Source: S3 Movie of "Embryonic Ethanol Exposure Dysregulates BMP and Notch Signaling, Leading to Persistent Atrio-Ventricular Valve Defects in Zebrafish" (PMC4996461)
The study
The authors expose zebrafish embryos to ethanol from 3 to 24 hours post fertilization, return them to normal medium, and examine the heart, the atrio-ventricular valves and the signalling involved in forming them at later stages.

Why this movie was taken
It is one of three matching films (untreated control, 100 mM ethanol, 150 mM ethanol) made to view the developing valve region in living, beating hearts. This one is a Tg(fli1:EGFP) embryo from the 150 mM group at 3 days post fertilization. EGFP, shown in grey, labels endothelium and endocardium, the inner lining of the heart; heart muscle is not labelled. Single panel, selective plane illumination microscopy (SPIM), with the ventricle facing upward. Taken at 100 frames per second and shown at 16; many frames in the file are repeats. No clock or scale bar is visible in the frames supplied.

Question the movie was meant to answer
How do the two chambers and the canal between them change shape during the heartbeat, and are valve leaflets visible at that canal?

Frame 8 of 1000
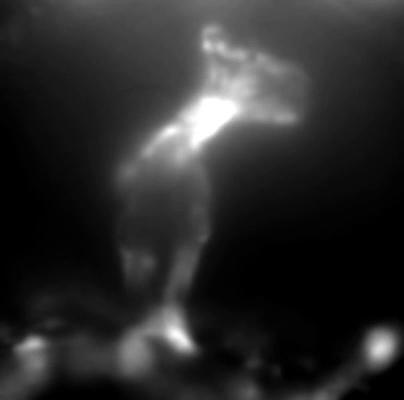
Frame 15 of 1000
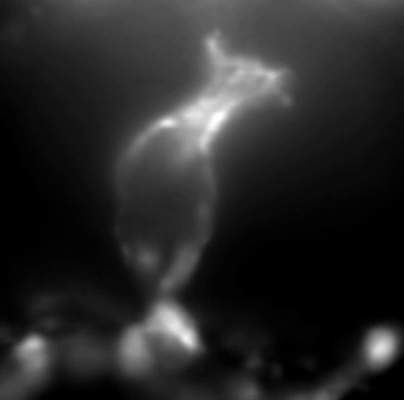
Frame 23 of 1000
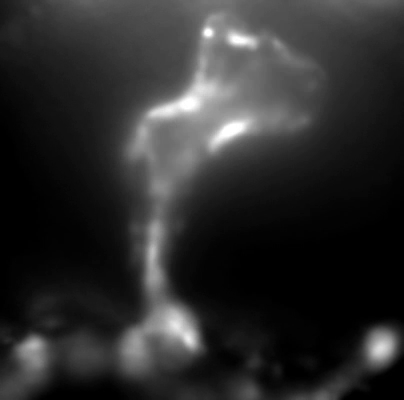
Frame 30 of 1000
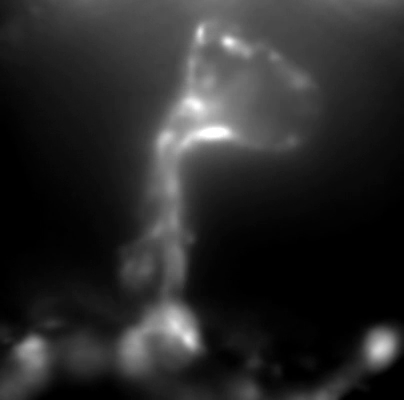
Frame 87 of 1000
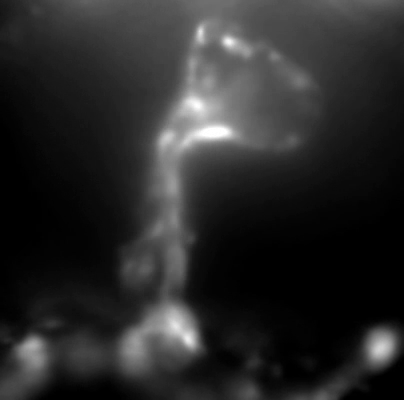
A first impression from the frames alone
A hazy endocardial tongue appears in the atrium only while the ventricle contracts, like an immature cushion pushed toward the atrium. Frames show a blunt tongue on the atrial side of the closed canal (8, 11, 41, 184, 215, 327, 358). It is weaker at 15, 72 and 103 and not evident once the walls are wide apart (21, 164, 337). It therefore follows the ventricular phase and recurs in every sampled beat. The notes treated it mainly as tilted wall. Inference: soft cushion tissue displaced toward the atrium by ventricular pressure would show the same phase locking. Out-of-plane canal wall gathered by constriction, or blur from the saturated mass beside it, would also fit.

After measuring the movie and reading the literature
Heart-canal "tongue" is probably out-of-focus canal wall
In one alcohol-exposed zebrafish embryo a hazy tongue shows at the mouth of the canal between the heart's two chambers in every measured beat, but while the ventricle is shrinking it stays put or draws back rather than pushing into the atrium, so it is more likely blurred canal wall than valve tissue forced backwards.

The decisive tests, neighbouring focal planes and lower exposure, cannot be run on this film. What follows concerns one embryo and one plane.

The haze is real. A peak separate from the right-hand canal wall was present in 34/34 complete beats at +2 to +6 frames after peak canal saturation, and in 32/34 at +8. It remained 40 grey levels above the lumen when saturated pixels had fallen to 22, so glow from the overexposed canal adds to it but probably does not make it alone.

The proposed cause, soft tissue pushed toward the atrium by ventricular pressure, is not supported. Between +2 and +6, while the ventricular area proxy falls from 9322 to 7757, the spot inside the haze and four edge measures advanced toward the atrium in 0/34 beats, and a fifth edge in 1/34. The spot moved toward the ventricle in 26/34. Other windows are less clean, and some go against this reading. The steepest-gradient edge moves atrial-ward from -2 to +8 in 33/34 beats, from 0 to +8 in 25/34 and from +4 to +8 in 20/34, and the 70% edge moves atrial-ward from -2 to +8 in 25/34. The fixed-threshold edge shows the opposite in 34/34. At -2 the haze still merges with the canal, so that early edge may be a different object. I therefore claim no atrial advance only for +2 to +6.

The timing claim is also too strong. At the ventricle's largest size the haze already spans the canal mouth as a curtain. It narrows to a tongue as the atrium widens, and its separate peak is lost at +10 while the ventricle is still small. Ventricular emptying and atrial filling overlap, so phase alone cannot identify a cause.

The most likely reading, about 70%, is canal wall lying in front of or behind the plane. This depth assignment is inference. A passive clump of canal-lining cells remains possible. The E100 film shows a weak edge across the atrial mouth and the control a blunt canal mass, by eye only; the E100 profile is weak and I have no valid count. Dose specificity is untested.

The paper reports peristaltic pumping and no obvious leaflets in straight hearts. Fig 1K, the matching phase at higher contrast, shows two bright walls with almost no haze; Fig 2 shows fewer cuboidal canal cells in fixed E150 embryos. The nearest related work follows normal canal cells through the beat in 3D. I found no biology here that needs a new explanation.

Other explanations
1. Cushion driven toward the atrium by ventricular pressure. FOR: right place, overlapping window, and the gradient and 70% edges advance when counting starts before ventricular emptying. AGAINST: 0/34 advance on five of six measures while the ventricle shrinks from +2 to +6; haze already present at maximal ventricular area. Pressure was not measured. About 0.08.
2. Glow from the saturated mass alone. FOR: 600-1160 saturated px near peak, which must add light. AGAINST: peak plus dip in 34/34 beats at +6 and 32/34 at +8, when saturation is 166 then 22 px. No lower-exposure test possible. About 0.1 as the sole cause.
3. Clump of canal-lining cells riding passively with the wall. FOR: faint spot; the paper finds fewer, unorganised cells at the canal in severe hearts (Fig 1D) and 0-2 superior and 2-3 inferior cuboidal cells in E150 at 52 hpf (Fig 2). AGAINST: unresolved, and no obvious leaflets reported. About 0.12.

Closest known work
Nearest: PMC4996461 (source, opened): same film; leafletless straight hearts pumping by peristalsis. Left over: the haze itself, unmentioned in the passages read.
PMC4894956 (opened, passages): 72 hpf kdrl:EGFP beating hearts, canal endocardial cells moving within cardiac jelly during contraction. Same: canal tissue followed through the beat. Differs: 3D imaging, ventricular inner curvature, not ethanol.
PMC8794269 (opened, passages): beating-heart 3D imaging of cushions becoming leaflets at 72-80 hpf, with valve cells more or less compressed through the cycle. Differs: z-stacks; normal, klf2 and occluded embryos.
PMC2773122 (opened, passages): reversing flow is strongest at the canal before leaflets form; about flow, not tissue.
Six searches showed no atrial tongue in titles and openings. Scherz 2008 was not opened. Nothing is left that I would call new biology.

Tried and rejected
Fixed-threshold tip alone (ventricle-ward in 34/34 for every interval tested): rejected as sole evidence because brightness falls too; five other measures added. First wall tracker: partly locked onto the saturated mass; repeated with a restricted window. Inside versus outside brightness (143 vs 105 at +2): confounded by light from the left wall. Correlation of haze with ventricular area (r=0.70): not causal, since atrial width and wall position change together. E100 per-beat line score: invalid, not used. First autocorrelation gave period multiples; refined to 29 file frames.

